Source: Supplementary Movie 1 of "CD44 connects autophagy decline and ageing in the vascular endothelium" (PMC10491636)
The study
The authors study the adhesion molecule CD44 in autophagy and ageing, using human endothelial cells, mice and the nematode Caenorhabditis elegans. In the worm they work on clec-31, a gene with sequence similarity to human CD44, and change its level by feeding worms bacteria that make double-stranded RNA (RNAi) or by overexpression.

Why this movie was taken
It is the control of a pair. The worm was fed bacteria carrying the empty RNAi vector (L4440; 'WT control RNAi'); the partner movie shows clec-31 RNAi. Movement was recorded with a CCD video camera under a stereomicroscope at 20 °C. The methods describe motility tests on day 7, but the age is not given for this movie. There is one panel, a bright round field with a dark surround, and no fluorescent marker. No clock, label or scale bar is visible in the frames supplied, and frame timing is not stated. The file has 2364 frames.

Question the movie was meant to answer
How does a control-fed worm move, as a baseline for comparison with a clec-31 RNAi worm?

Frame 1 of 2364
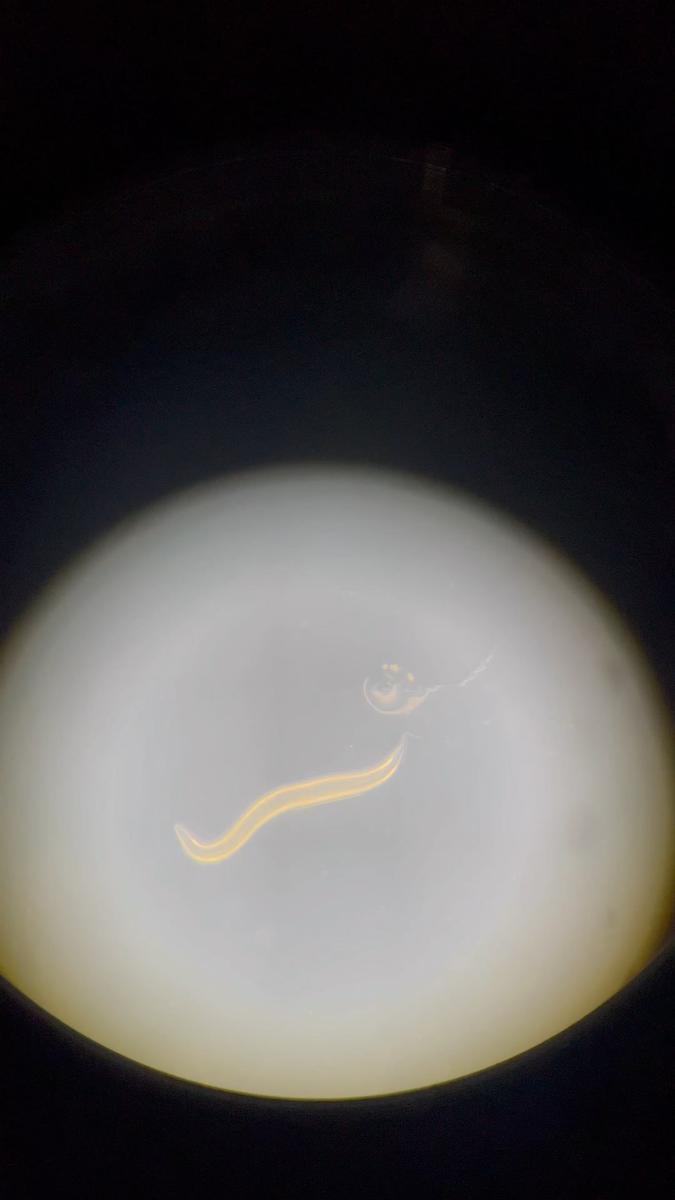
The subject is a single C. elegans, whose movement reads out a compact neuromuscular system. Its 95 body-wall muscle cells lie in four longitudinal strips, anchored through the epidermis to an elastic cuticle around a pressurised body. From other work, cholinergic motor neurons contract muscle on one side while GABAergic neurons relax the opposite side. Stretch feedback helps pass each bend along the body, and on a surface a head-to-tail wave drives the worm forward. Motility declines with age as muscle and neuromuscular signalling deteriorate, so it serves as a functional measure of health. This worm ate empty-vector bacteria, so clec-31 should be at its normal level; its gait is the baseline for judging the knockdown.

The worm now holds alternating dorsal and ventral bends: a sharp one near the blunt end, a shallower opposite one at midbody, and another toward the finely tapered end. The taper suggests that end is the tail and the blunt one the head. Such an S-shape fits crawling better than the C-shaped bends typical of swimming, and the smooth, full outline gives no sign of collapse. One frame cannot show whether the bends are travelling or simply held, or in which direction. The granular, ring-shaped patch beyond the tail cannot be identified.

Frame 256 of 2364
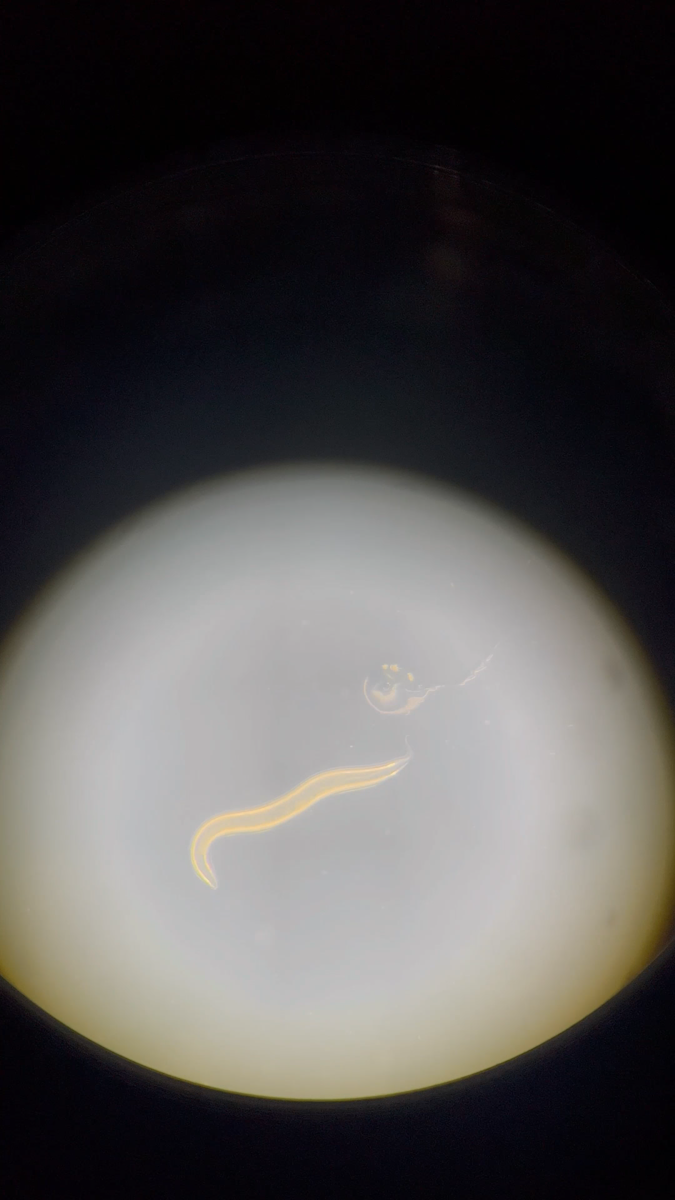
The worm is running the forward motor pattern but gains almost no ground. It switches the contracting side at the head: the front barely shifts at first, then swings quickly across to the opposite side, and the new bend deepens more slowly into a hook. The older bends meanwhile move toward the tail, the midbody crest by roughly a fifth of body length, and the curled tail partly straightens. Bends are therefore travelling rather than held, and their direction supports the blunt end as the head.

Head motor neurons probably started the reversal, with stretch feedback in the cord motor neurons carrying it back as dorsal and ventral muscles trade activity. The old head bend fades as it goes: it turns the body through about 115° at the head but only about 20° by the time it reaches midbody. On firm agar, a crawling worm slides through bends that stay nearly fixed on the surface. Here the bends slip backward while the tail keeps its place apart from a sideways sweep. Weak traction, perhaps a liquid film, could explain this, but so could trunk bends too shallow to push; the muscle clearly works at the head. The S-shape alone was thus weak evidence for crawling.

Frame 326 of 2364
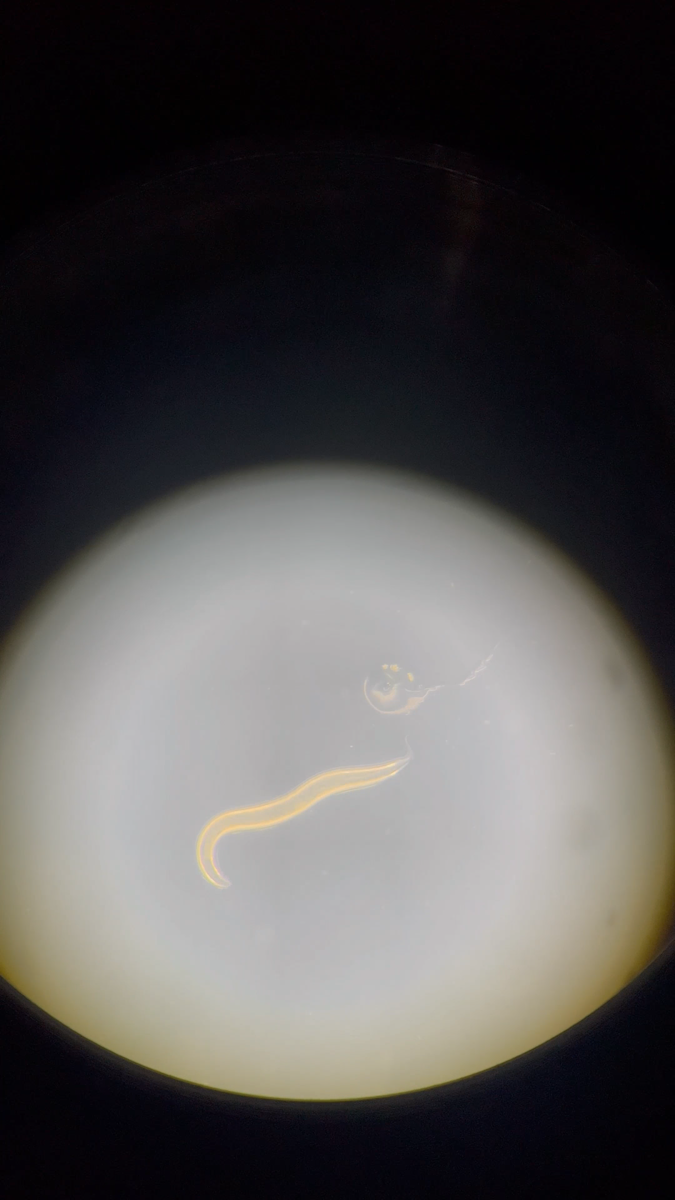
The worm has nearly paused its body wave while its head keeps searching. The hook at the head first loosens as the tip swings outward and briefly curls slightly to the opposite side, then it tightens again on the original side, ending more curled than before. Behind the neck, the midbody bends and the tail barely change, so this head swing does not launch a new travelling bend.

Head and neck muscles have their own motor neurons and can bend semi-independently of the trunk. In other work, head motor neurons such as RMD and SMD drive these swings. Here only the foremost part changes sides; the neck bend stays on its side throughout, at about a fifth of body length from the nose, so stretch feedback has little new bend to pass backward. The held trunk posture suggests steady muscle tone, or simply resistance from the surroundings, rather than paralysis, since the same muscles moved earlier. Slipping could explain the earlier lack of travel, but now the wave itself has stalled. A brief pause alone cannot show ageing.

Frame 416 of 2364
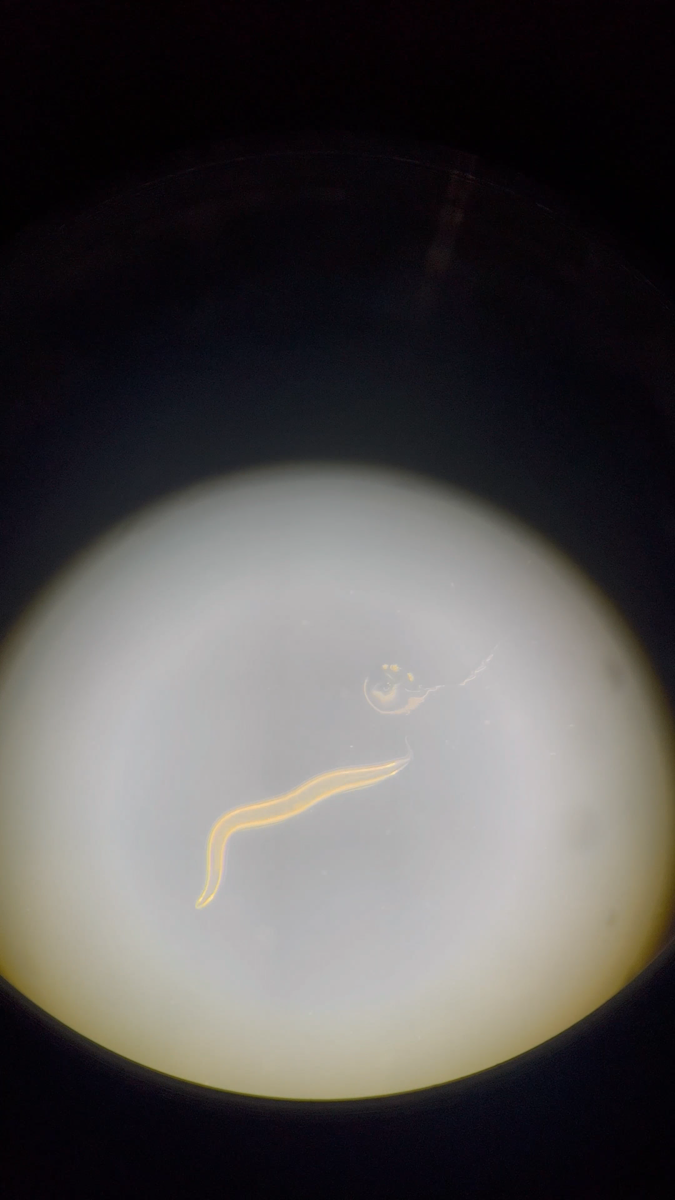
The worm now bends its head to the other side and keeps it there, a larger reversal than the brief nose flick of the last head swing. The nose crosses over first, then the whole front swings out of the hook and past straight. The nose flexes to the new side twice, with a partial straightening between, so it is nodding as it swings. The old bend is not erased: it becomes a corner behind the neck and softens somewhat, while its peak shifts from roughly a fifth to three tenths of the body length from the nose. So a new bend begins at the tip while the previous one retreats, again the head-to-tail order of the forward pattern.

Head motor neurons have probably swapped which side is excited, with GABAergic RME neurons, whose activity sets head-bend amplitude in other work (PMC4854516), perhaps helping release the hook. The midbody bends and tail hold nearly still, so the wave has hardly reached the rear trunk and the worm makes no progress. The front neuromuscular circuit clearly works on both sides; whether the cord will carry this new bend backward is still open.

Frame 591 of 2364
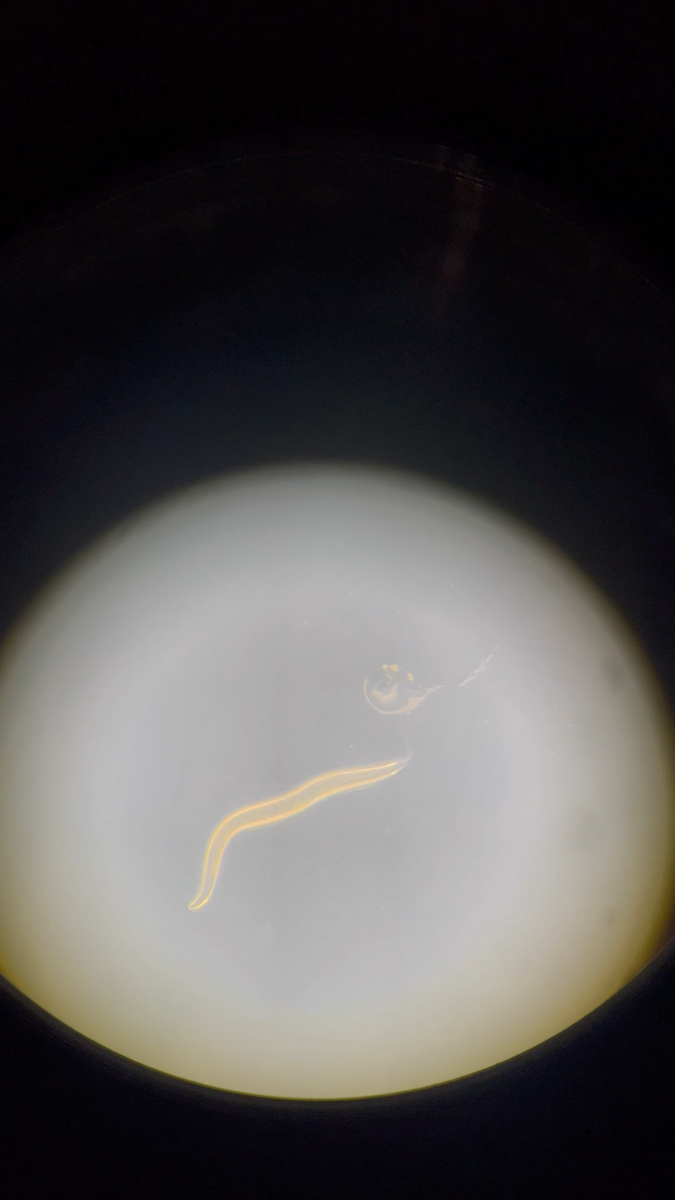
The worm keeps searching with its head while the trunk stays parked, and the cord has not carried the new head bend backward. The nose relaxes to nearly straight, flexes again to the same side, straightens once more, then curls a third time by about the same amount, without clearly crossing to the other side in between. The corner behind the neck rounds and opens a little in place, still about three tenths of the way back, while the midbody and tail hold still. The earlier head reversal therefore looks more like searching than the start of a forward wave.

This split fits the wiring known from other work: nerve-ring motor neurons drive the foremost muscles, while ventral-cord motor neurons control the trunk, and removing the premotor interneurons stalls the body so that head bends no longer propagate (PMC5780044). Probably the head circuit is cycling while forward drive to the cord, through AVB interneurons and B-type motor neurons, stays low. The nose flexions may also be too small and too far forward to stretch the trunk enough to recruit it. Repeated, undiminished flexing argues against failing head muscle, but cannot separate a voluntary pause from age-related weakness in the trunk.

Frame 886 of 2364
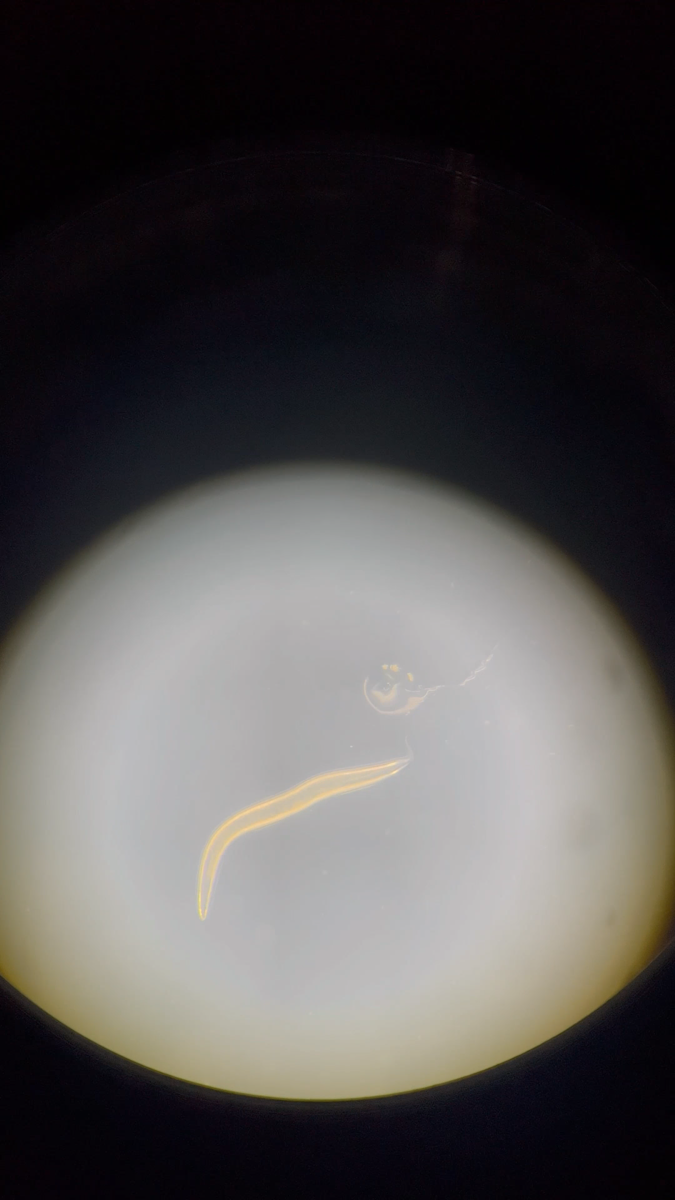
The worm's trunk remains parked while head searching dwindles and then crosses over. The nose partly straightens and flexes again to the same side three times, each flexion weaker than the one before and the last only faint. It then swings gently the other way, so the counter-bend at the front disappears and head and neck form one smooth arc. The corner behind the neck broadens toward the head rather than travelling tailward, and the midbody and tail barely change.

The head motor neurons have probably ended their bias toward one side, letting opposing muscle relax or gently contract; a passive return toward the neck's held curve would look similar. The earlier counter-bend was thus cancelled in the head without being carried down the body, which strengthens the reading of searching over a forward wave. The forward spread of the neck bend might suggest backing up, but the still tail argues against it. The pause is now long, yet it still cannot distinguish low locomotor drive from weakness in the trunk.

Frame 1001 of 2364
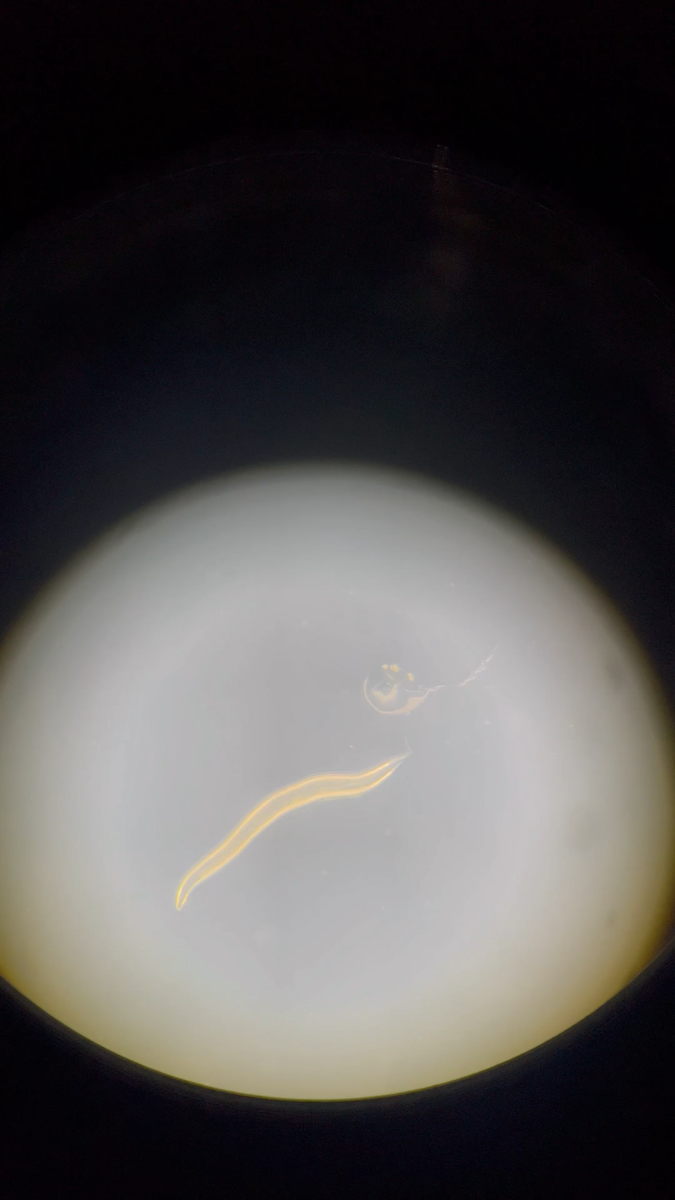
The worm ends its long pause by sending its bends toward the head. The corner behind the neck travels toward the nose, from just over a quarter of the body length back to close behind the tip. The nose curls as the bend arrives, then uncurls as it runs out at the tip. An almost straight stretch follows it headward. The faint crest in the rear trunk then deepens and moves forward to about 60% of body length, and last the slight bend at the tail deepens.

This is the backing-up pattern, so the earlier headward spread of the neck bend, which I discounted because the tail was still, was probably its beginning. In other work, AVA interneurons drive reversals through A-type motor neurons (PMC5780044). The bends travel headward, but movement begins at the front and recruits the tail last, so the tail does not visibly trigger this first backing wave; neck bends already present seem to move first. The tail tip hardly retreats, so this wave slips as the forward one did. Renewed bending along the trunk makes fixed trunk weakness a less likely cause of the pause; low locomotor drive fits better, though the trigger for backing is not visible.

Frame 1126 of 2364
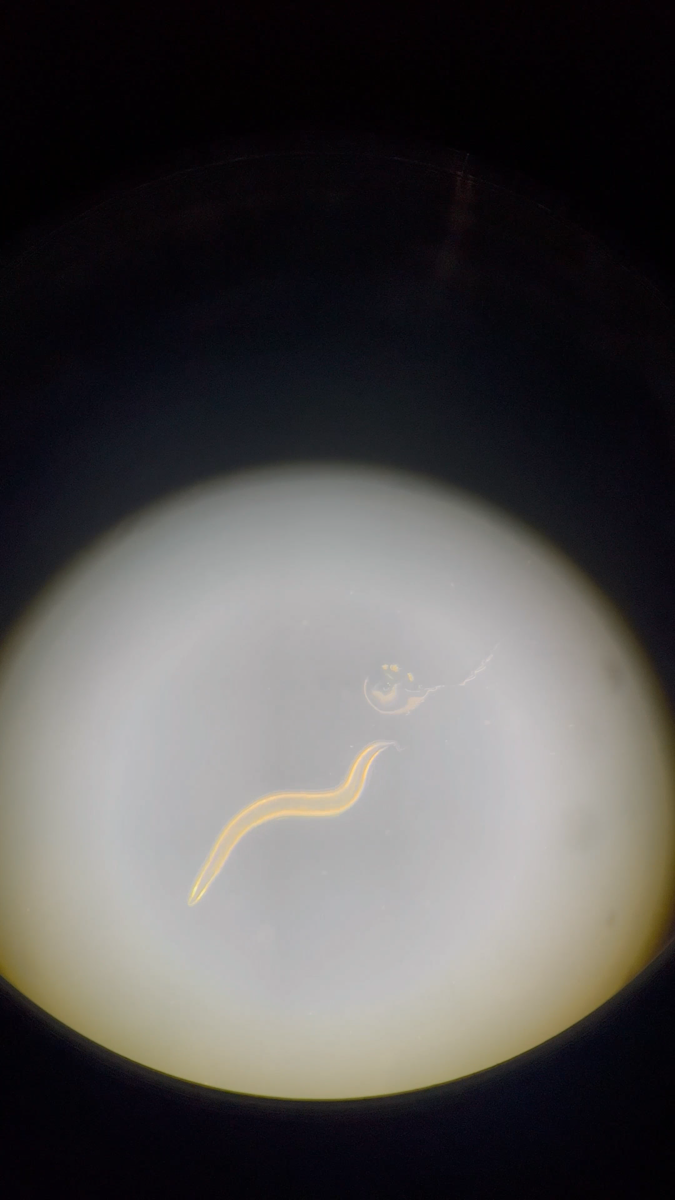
The worm keeps backing up, with its tail now starting each new bend. The bend ahead of the tail tip deepens quickly into a corner. The tail then curls over to the opposite side more slowly, adding a fresh bend behind it as the corner moves headward. The midbody crest travels from roughly three fifths to two fifths of the body length from the nose and deepens, while the nose uncurls and a very shallow opposite bend in the neck fades out.

Posterior A-type motor neurons have probably alternated dorsal and ventral excitation. In other work, they can generate rhythmic backward drive themselves, with AVA engaging them (PMC5780044), so the head need not set the beat. The nose's straightening may be the arriving wave rather than renewed searching. Strong bends of both signs in the rear trunk further weaken the case for fixed muscle weakness there. The body retreats by only a hundredth or two of its length, however, so waves are still slipping.

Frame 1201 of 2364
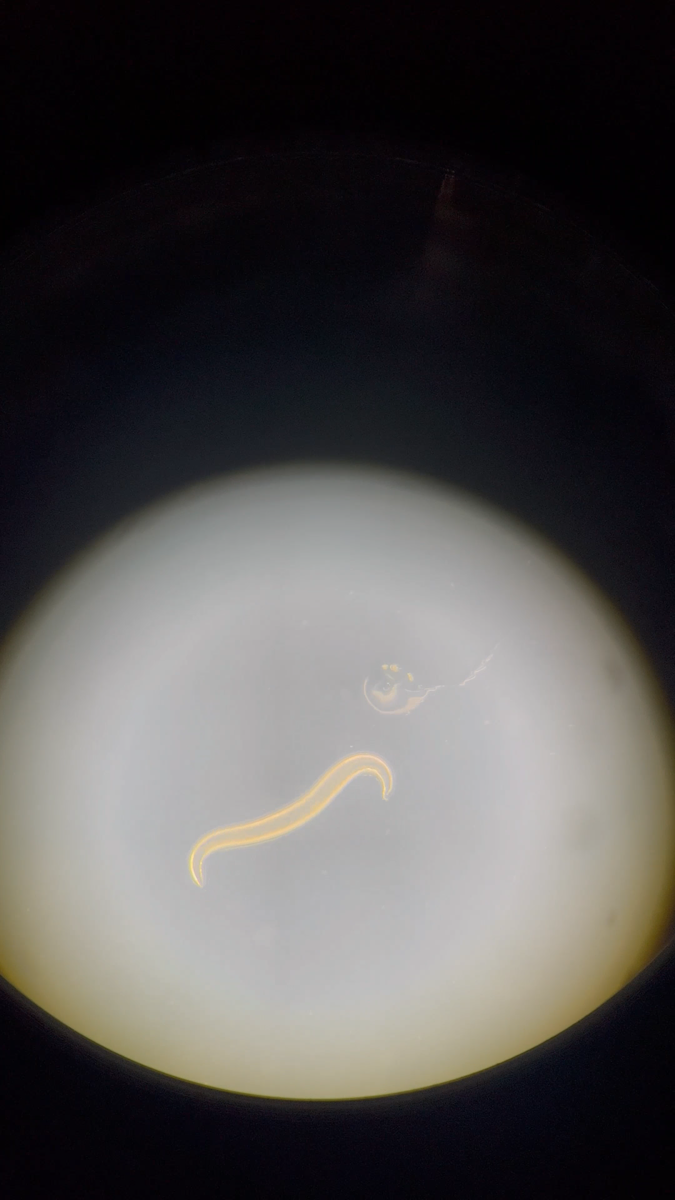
The worm keeps backing up, and the whole alternating pattern moves headward together. The crest travels from roughly two fifths of the body length to close behind the nose, where it tightens into a hook. The opposite corner in the rear trunk moves to midbody and flattens into a shallow arc, losing about half its angle, while the tail steadily curls into a deep new bend.

A-type motor neurons are probably still alternating dorsal and ventral muscle in sequence. The flattening could mean weaker midbody drive or stiffer resistance there; the head hook could be the arriving wave, head motor neurons adding to it, or both.

The head and tail bends, on the same side, lie about three quarters of a body length apart, with the arc midway between them. In other work, crawling waves are shorter than the body and waves in thin liquid are longer (PMC4277086). A slippery surface therefore fits better than deep liquid: the bends move a quarter to a third of the body length, but the body retreats only about two hundredths. The shallow midbody arc would also push weakly, so traction need not be the only cause.

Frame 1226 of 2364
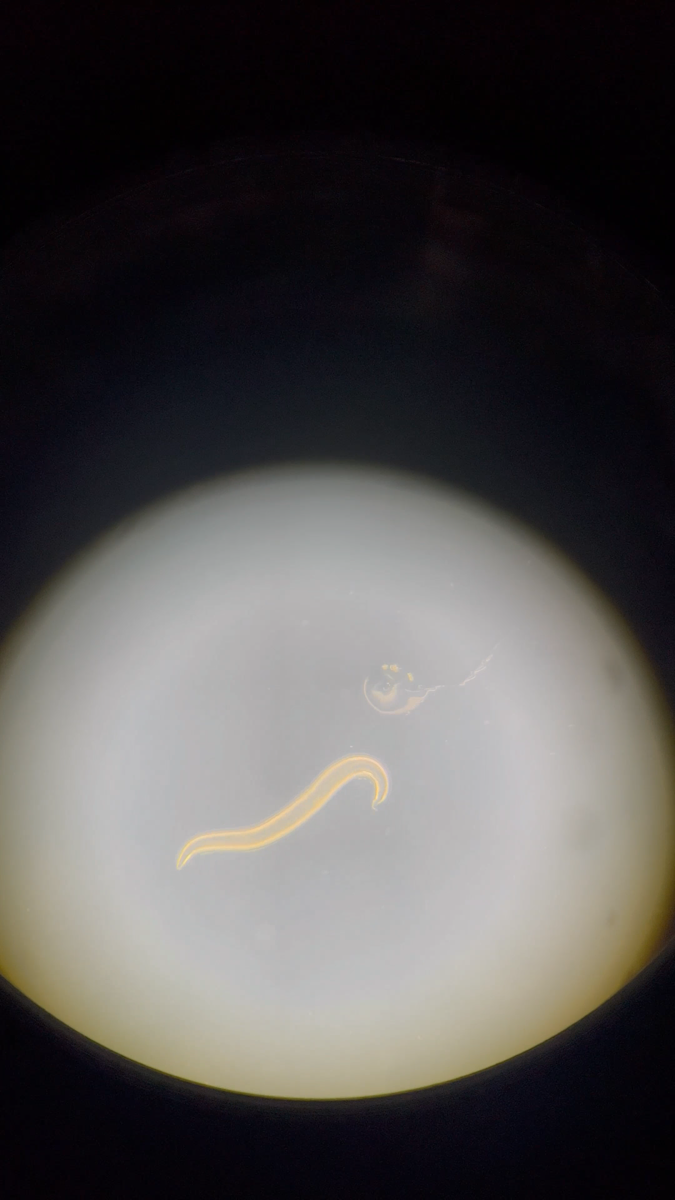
The worm keeps backing up, and the head hook is now running out at the nose. As the shallow opposite arc moves forward, from roughly half of the body length from the nose to two fifths, the hook steadily loosens and the nose swings outward. This order suggests the hook was mainly the arriving wave, though head motor neurons may also have contributed. The arc keeps its identity but stays shallow as it advances, so the flattening at midbody has not yet been made good.

At the other end, the tail curls further as its bend spreads headward, and the very tip now kinks slightly the opposite way. That may be the next counter-bend starting, if posterior A-type motor neurons are switching sides, or simply the thin, passive tail spike dragging. The tail tip slides only a little along its curve and the nose swings sideways rather than following, so the wave still buys little retreat.

